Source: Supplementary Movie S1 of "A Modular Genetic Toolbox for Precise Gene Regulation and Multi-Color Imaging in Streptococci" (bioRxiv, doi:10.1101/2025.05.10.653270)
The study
The authors build fluorescent-protein cassettes and constitutive or inducible expression systems for streptococci, and test them in Streptococcus thermophilus and S. salivarius.

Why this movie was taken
It is the test of triple labelling in single live S. salivarius cells (strain VL5940). HlpA, a histone-like DNA-binding protein, is fused to mTurquoise2 and made constitutively; FtsZ, a tubulin-like division protein, is fused to mNeonGreen (induced with aTc); DivIVA, a membrane-tethered protein, is fused to mScarlet-I (induced with xylose). Cells had both inducers for 2 h before imaging, and in the agarose pad (30 °C). Widefield time-lapse; fluorescence was deconvolved. The legend lists phase contrast, three fluorescence channels and an overlay, but the frames seen show one overlay panel: grey phase contrast with blue, green and red, presumably HlpA, FtsZ and DivIVA respectively. There are 30 frames; no clock or scale bar is visible. The related figure uses 10 min intervals; the movie's interval is not stated.

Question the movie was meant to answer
Where is each of the three proteins within the cells, and how do their positions change over time relative to one another?

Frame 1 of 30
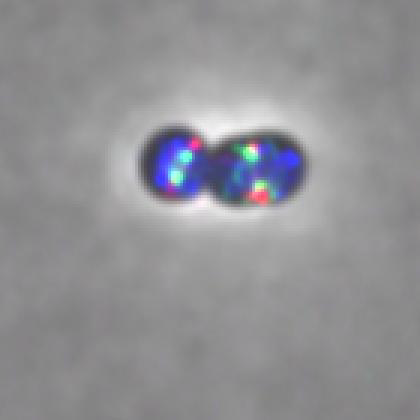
This is a pair of *Streptococcus salivarius* cells, ovococci that divide across their short axis and stay joined as chains. Before dividing, each cell must copy and separate its chromosome, which HlpA coats and so reports as the nucleoid. FtsZ polymerises into a mid-cell ring that recruits the machinery building the septal wall. DivIVA favours strongly curved membrane; in the related pneumococcus it builds up at constricting division sites and is also found at poles, where it declines as the septal pool grows (PMC11481917). The movie asks how these three positions shift relative to one another through growth and division, assuming the overlay channels follow the presumed assignment.

The cells have probably nearly finished their shared division, because a deep waist separates them and little FtsZ remains there. Both already have new division sites: each has a pair of FtsZ spots across its middle, as expected of a ring seen edge-on, with DivIVA just outside them near the membrane. FtsZ lying inside DivIVA suggests a ring that has begun to narrow, particularly in the rounder cell, where FtsZ spans only about 60% of the cell's width, although neither outline is clearly pinched there. In the longer cell, weaker FtsZ also lies on both sides of the main pair, so some may already be spreading toward the next sites. HlpA fills much of the rounder cell and still overlaps FtsZ, so its DNA is not visibly separated. In the longer cell, HlpA is patchier and strongest toward the outer pole, possibly reflecting chromosome segregation.

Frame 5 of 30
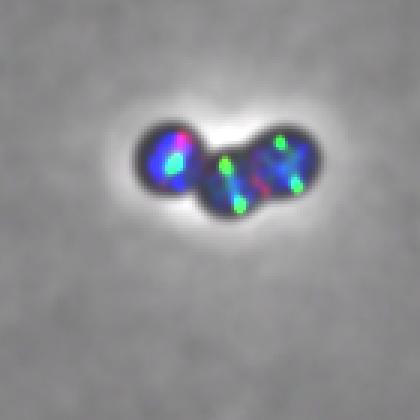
The longer cell is completing its division while its two halves prepare for the next one. FtsZ builds a new ring across the middle of each half, first in the half beside the round cell and then in the outer half, while some still lies between the two DivIVA spots at the old septum. FtsZ then leaves that septum, and DivIVA closes from two edge spots into a band across it as the waist deepens. DivIVA therefore outlasts FtsZ there, marking the forming poles. In pneumococcus, MapZ rings guide FtsZ from the old septum to future sites, and DivIVA stays at the septum after most FtsZ has left (PMC6386697); similar recycling is likely here, though new synthesis could contribute. HlpA occupies both halves, supporting chromosome segregation.

The round cell behaves differently: it neither grows nor pinches, yet its two FtsZ spots merge into one central mass that shortens from about 60% to about 40% of the cell's width, while DivIVA stays at the edge. This fits a division ring closing slowly inside a cell that is not elongating. HlpA still surrounds FtsZ, so the ring is narrowing over DNA that has not visibly separated.

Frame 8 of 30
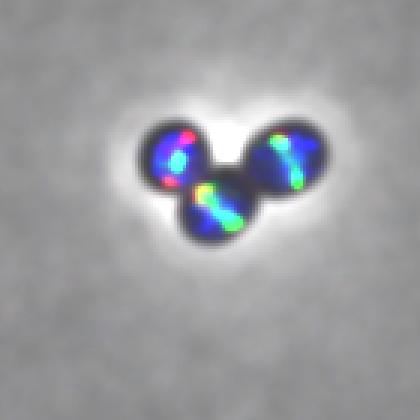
The two daughters of the longer cell have moved from finishing one division to equipping the next. At their shared septum, DivIVA shrinks from a band to a spot, fades, and is no longer visible as the waist deepens, so it outlasts FtsZ there but does not persist at the new poles. DivIVA meanwhile begins to overlap FtsZ at the new rings, most clearly at one edge of the middle cell's ring. This fits late recruitment to membrane curving at a young septum; the protein may be recycled from the old septum or newly made. Neither ring has clearly narrowed: FtsZ still spans each cell. HlpA lies on both sides of the middle cell's ring, suggesting that its chromosome is starting to separate.

Growth of the linked daughters probably swings the middle cell outward, folding the chain. The round cell scarcely grows or pinches, but its central FtsZ keeps shrinking, to a compact mass little longer than it is wide, and DivIVA now marks both edges of the cell outside it. Its ring therefore seems to be closing, more slowly than the daughters are building theirs and without the elongation that accompanies their division.

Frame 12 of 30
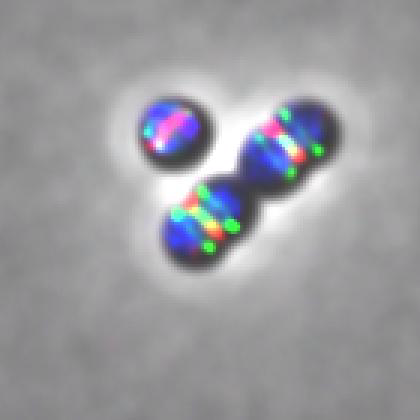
The two linked daughters now hand FtsZ from their current division sites to the next. In the middle cell the ring forks at its edges, first one and then both, and the branches move apart into two full-width rings flanking a narrower central one. The outer cell follows slightly later. In pneumococcus, young FtsZ rings likewise move out from the old septum together with MapZ rings, giving three parallel rings before the middle one empties (PMC6386697). This visible splitting favours recycling over new synthesis alone, probably guided by MapZ-like markers carried outward as new wall is inserted at mid-cell. The remaining FtsZ narrows while DivIVA strengthens at the membrane edges outside it, suggesting that it occupies the curved septal base as FtsZ leads closure. HlpA fills both halves and thins at mid-cell, so the chromosomes are largely separated.

The round cell reaches a similar stage without growing: its FtsZ contracts to a small central spot between two DivIVA edges, then leaves the centre, and DivIVA appears as a band across the cell with FtsZ spots at the edge. Its neighbours show no such band yet, and its outline never pinches, so its septum has probably closed or nearly closed without splitting into two poles. It abruptly separates as the chain straightens, probably releasing growth strain; rolling and motion between channels may have offset its signals, so the band is less certain than the FtsZ closure.

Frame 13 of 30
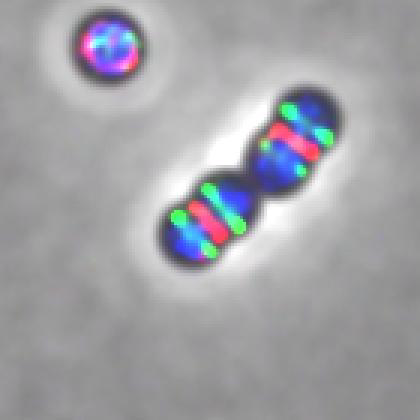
The linked daughters finish the FtsZ handover: the central FtsZ between the flanking rings disappears from both within one interval, while DivIVA changes from strong edges into a continuous band across each septum. As in the earlier division, DivIVA outlasts FtsZ. The waists are still shallow, so FtsZ appears to leave before the cells are fully pinched; in pneumococcus, septal wall synthesis can continue after FtsZ departs, and that is probably happening here.

FtsZ brightens at most of the next sites, consistent with recycling. The gain is uneven: in one daughter the half beside the old junction has the strongest ring, whereas in the other that half has only faint edge spots, so pole age alone does not explain it. HlpA lies on both sides of each DivIVA band, supporting completed or nearly completed segregation.

The round cell drifts away and its DivIVA band becomes rim patches around HlpA. It has probably rolled, perhaps showing its ring nearly face-on, so its division progress cannot be judged.

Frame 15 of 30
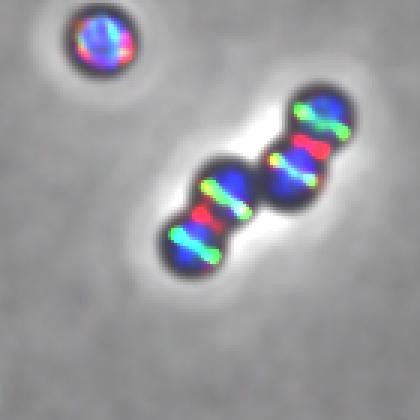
The linked daughters keep pinching after FtsZ has left: both waists deepen and the DivIVA bands shorten with them, supporting the earlier inference that septal wall synthesis outlasts FtsZ. Closure is furthest along in the daughter whose DivIVA is now weaker and lopsided, so DivIVA is probably starting to leave there, as at the previous septum.

FtsZ now forms a continuous band across all four halves. The half that had only faint edge spots has caught up, so its lag was a matter of timing. These rings lie across HlpA-filled regions, so FtsZ assembles before the DNA beneath has cleared; pneumococcus likewise does not wait for an empty mid-cell.

DivIVA begins to overlap the new rings' edges, most clearly in the two halves beside the old junction. One does so while its old septum still holds strong DivIVA, so recruitment does not require that site to empty first.

The separate round cell keeps DivIVA patches around HlpA but shows no clear pinch.

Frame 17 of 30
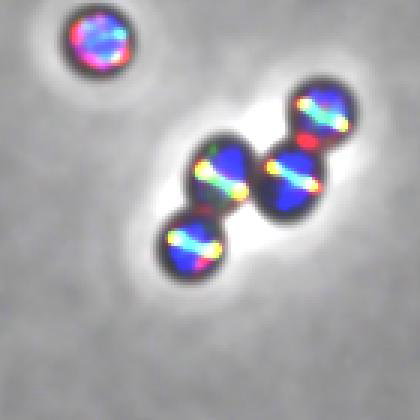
The four new cells now move DivIVA into their next division sites as their previous septa close. DivIVA joins FtsZ at both edges of all four rings, including the two outer cells, which lagged before. FtsZ still spans each cell and no pinch is visible there, so DivIVA arrives before detectable constriction. It probably senses slight membrane curvature or binds early division proteins.

At the two older septa, DivIVA shrinks from a band to a compact remnant. The septum judged further along last time loses it first, almost completely, while the other keeps a strong spot. Recruitment and loss therefore overlap, so recycling may contribute but cannot be separated from new synthesis.

HlpA flanks the ring in the cells with clear nucleoids, but in one middle cell it is concentrated in one half, so segregation there is unresolved. The chain folds further at its old junction, probably because growing cells push past one another. The detached round cell keeps peripheral DivIVA without a pinch.

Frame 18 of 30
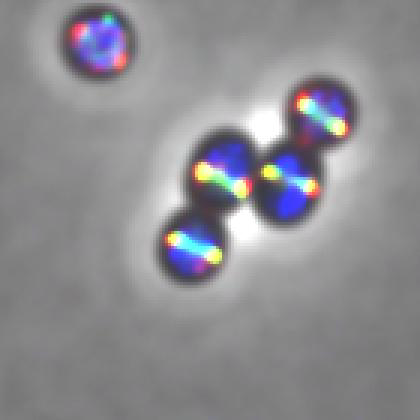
The last strong DivIVA remnant drops from a compact spot to a faint trace at the slower of the two older septa within one interval. The other older septum was already almost empty and dims further, so both sites are heading the same way at slightly different times. The cells remain attached, so losing septal DivIVA does not require them to separate. The protein could diffuse away, be degraded or move to the new rings, but their signal does not rise clearly enough to show a transfer. DivIVA near the outer pole of one end cell dims in the same interval, so a change of focus may explain part of the sudden drop.

At several new ring edges, DivIVA now extends just outside FtsZ, most clearly in the outer cell beside the septum that has just dimmed. This may be the start of FtsZ moving inward ahead of DivIVA, but the rings still span the cells and no new waist is visible.

HlpA forms two joined lobes across one middle cell's ring, suggesting ongoing segregation. Its neighbour still holds HlpA mostly in one half, so its ring has persisted beside an apparently unsegregated chromosome, unless part lies out of focus. In the round cell, DivIVA is reduced mainly to two opposite edge patches, without a pinch.

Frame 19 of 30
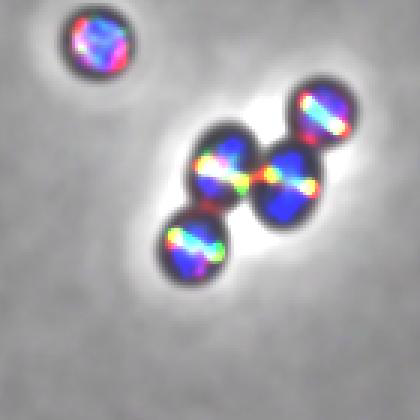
The lagging middle cell now has HlpA on both sides of its FtsZ ring: a smaller lobe appears in the half that looked empty and joins the larger one across mid-cell. Its chromosome is probably being separated through a ring that assembled first, as in its neighbour. The cell also shifted, so a roll that brought hidden DNA into view could explain part of this sudden change.

All four rings still cross most of each cell without a clear new waist. In the shifted cell, DivIVA overlaps more of the ring, but FtsZ and DivIVA are displaced sideways at its edges and in the attached outer cell; movement between channels could cause this, so it is weak evidence for inward movement.

DivIVA is visible again at both older septa, more strongly at the one that dimmed last. The preceding dip was therefore partly a matter of focus or tilt, and residual protein persists at both sites after most has left. The round cell holds DivIVA in two opposite arcs, still without a pinch.

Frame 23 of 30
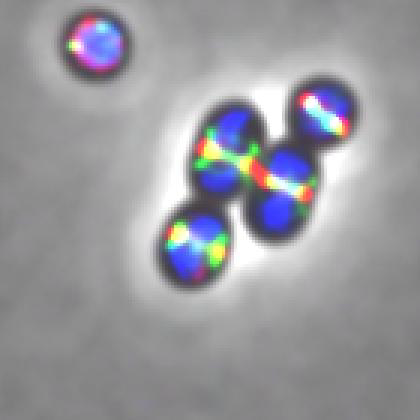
The chain begins another FtsZ handover, repeating the previous cycle. In one middle cell, FtsZ sprouts branches from both edges of the ring, one pair on each side, leaving a narrower central band. Its neighbour shows only faint flanking spots, one outer cell's FtsZ spreads along the membrane at both edges, and the other keeps a single band. The repeat strengthens the case for recycling, with branches probably following MapZ-like markers carried outward by new wall growth.

DivIVA now clearly lies outside the remaining FtsZ in both middle cells, suggesting constriction has begun; its strong signal where they touch probably combines both ring edges. Both cells have lengthened. HlpA now forms two masses across the ring of the earlier laggard, so its chromosome has largely segregated, whereas in its neighbour two HlpA lobes are still joined through the ring.

Residual DivIVA fades from both older septa while the cells stay attached, so its loss is now nearly complete. The round cell retains DivIVA around its rim and shifting FtsZ spots, but neither lengthens nor pinches.

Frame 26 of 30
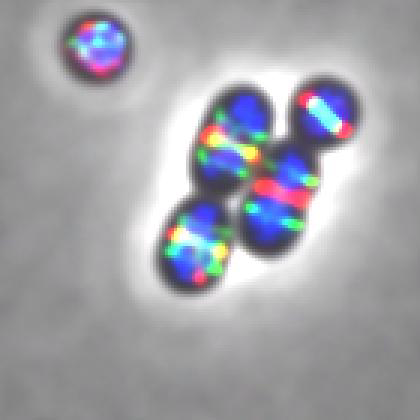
The middle cell that trailed in forming new FtsZ branches now finishes its handover first. Its central FtsZ shrinks inward between the DivIVA edges, slowly and then to a single spot, and disappears as DivIVA spreads across the whole septum. Its two HlpA lobes, joined through the ring until now, part over the same interval, so the last FtsZ leaves about when the DNA clears. New FtsZ brightens at both edges of one half and mainly at one edge of the other, already overlying HlpA. The other middle cell has four clearly separated flanking spots but keeps a central band. The old ring's closure therefore probably sets when its last FtsZ leaves, rather than how early the branches appeared.

The outer cell attached to this slower cell follows, its membrane-spread FtsZ resolving into branches. DivIVA brightens near its outer pole, where it has been visible with varying strength for several intervals, so DivIVA can persist away from septa.

The other outer cell is different: it stays round and has not grown, but its FtsZ keeps shortening to about two-thirds of the span between stronger DivIVA edges, with no branches. Its ring can thus narrow without the elongation and handover seen in the other cells, much as the round cell's did earlier. The round cell still neither grows nor pinches.

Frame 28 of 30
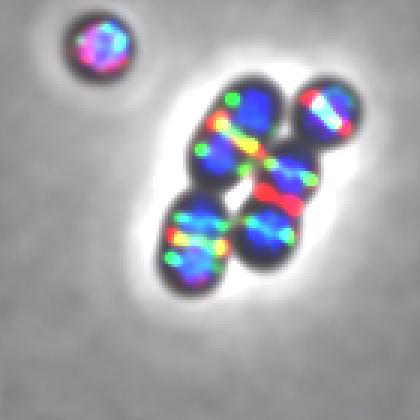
The middle cell that finished its handover first is now pinching and re-equipping both halves. Its waist deepens at the DivIVA band, still without FtsZ, and FtsZ fills in the missing edge of the lagging new ring, so both halves now have a ring crossing HlpA-filled DNA. Assembly was uneven only briefly, as in the previous cycle.

The slower middle cell still holds central FtsZ, but the HlpA overlap there falls and DivIVA extends inward from both edges; DNA may be clearing as the septum closes, although this overlap has fluctuated before. Its flanking FtsZ lies farther from mid-cell along one side, while the opposite spots are weaker and fluctuate; tilt or focus could explain this imbalance. The attached outer cell resolves its branches into a clear new ring in its inner half and edge spots in the other, around a narrower central band. Its outer-pole DivIVA dims without disappearing, continuing the fluctuation seen there.

The other outer cell still has not grown, and its FtsZ shortens again, to a little over half the span between its DivIVA edges; a faint signal in its outer half may be an early branch. The round cell still neither grows nor pinches.

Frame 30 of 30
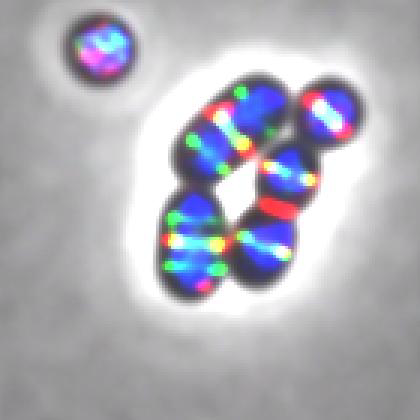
The middle cell furthest ahead now recruits DivIVA to its next sites while its previous septum is still closing. DivIVA joins FtsZ at both edges of the new ring in the half beside the outer cell, and begins to at one edge in the other half. The old DivIVA band shortens as the waist deepens, so the two stages overlap, as in the earlier cycle.

The slower middle cell and its attached outer cell retain central FtsZ between DivIVA edges while FtsZ fills in their next rings unevenly. HlpA again overlaps the slower cell's central FtsZ, and DivIVA is back at the edges, so its DNA has not clearly parted. Outer-pole DivIVA brightens again, so that pool is persistent but variable. The other outer cell's possible FtsZ branch does not develop; its narrowed FtsZ still lies between DivIVA edges in a round cell that has not grown.

The growing cells thus repeat one sequence: FtsZ assembles across unseparated DNA, DivIVA joins, FtsZ moves on, and DivIVA remains through closure. This matches the order described in pneumococcus, where DivIVA moves to the next sites late in the cycle (PMC6386697). The round cell still neither grows nor pinches.

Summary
S. salivarius* links chromosome separation to division by repeatedly building septa at mid-cell. FtsZ assembles across HlpA-coated DNA that has not yet visibly separated, DivIVA joins at the membrane edges, and FtsZ moves on to the daughters' future sites while DivIVA stays as the waist deepens. One cell of the starting pair went through this repeatedly. Its first septum passed from FtsZ to DivIVA by frame 5 and lost DivIVA by frame 8. FtsZ branched outward over frames 9–12 and left both daughters' septa in frame 13. The new rings filled in by frame 15 and gained DivIVA by frame 17, and branching resumed by frame 23. By frame 26 one of the four cells had completed this handover, and by frame 30 DivIVA was reaching its next sites. The visible branching favours FtsZ recycling, probably guided by MapZ-like markers, as in pneumococcus (PMC6386697). The other starting cell never clearly grew or pinched, yet its FtsZ narrowed to a central spot by frame 10 and left the centre by frame 11; it detached around frame 12. One outer cell of the chain later did something similar: it stayed the same size while its FtsZ shortened to a little over half its DivIVA span. At 10 min intervals, which are unconfirmed, the movie would span about 290 min.

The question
The movie answers it partly. The order of FtsZ and DivIVA is clear in the growing lineage. FtsZ spans mid-cell (frame 15), DivIVA joins its edges (17) and then lies outside the remaining FtsZ (12, 23), FtsZ moves to flanking sites (9–13, 23–26), and DivIVA forms a band that shrinks (13–17, 26–30), leaving a faint remnant that varies until about frame 22. HlpA occupies both halves and often ends up on either side of the ring; in the fastest cell its two lobes part as the last FtsZ leaves (24–26). Its timing is otherwise less certain because overlap and rolling obscure separation (18–19, 28–30). Channel identities are presumed, the interval is unstated, only one lineage divides, and induced fusions may differ from native proteins.

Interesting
1. Sister cells fall out of step. In frame 30 the most advanced middle cell and the least advanced outer cell are sisters. The outer one has not grown since about frame 15, yet its FtsZ keeps narrowing without branching, as in the starting round cell. Ring narrowing may therefore be separable from elongation, and from FtsZ handover. Both outer cells carry older poles, but only one stopped growing, so pole age alone does not explain it. My confidence is high for the arrest in growth and low for the cause. Tracking many lineages with a label for new wall would test this.

2. The cycle seems to slow. The fastest cell's handovers finish at frames 13 and 26, whereas the previous one had finished by frame 5, and other cells take longer still. The growing chain's area doubled in roughly 10–12 frames at first and 14–18 later, partly because one cell stopped growing. Crowding, light damage or fusion expression could be responsible. My confidence is moderate for the slowing and low for the cause. Varying light dose and inducers, with unlabelled controls, would separate these.

3. DivIVA lingers near one outer pole, visible in nearly every frame from 16 on with varying brightness, although other poles lose it. It could be a retained polar pool or an aggregate of the induced fusion. I am fairly sure of the signal but not its nature. Photobleaching recovery and native-level expression would distinguish them.

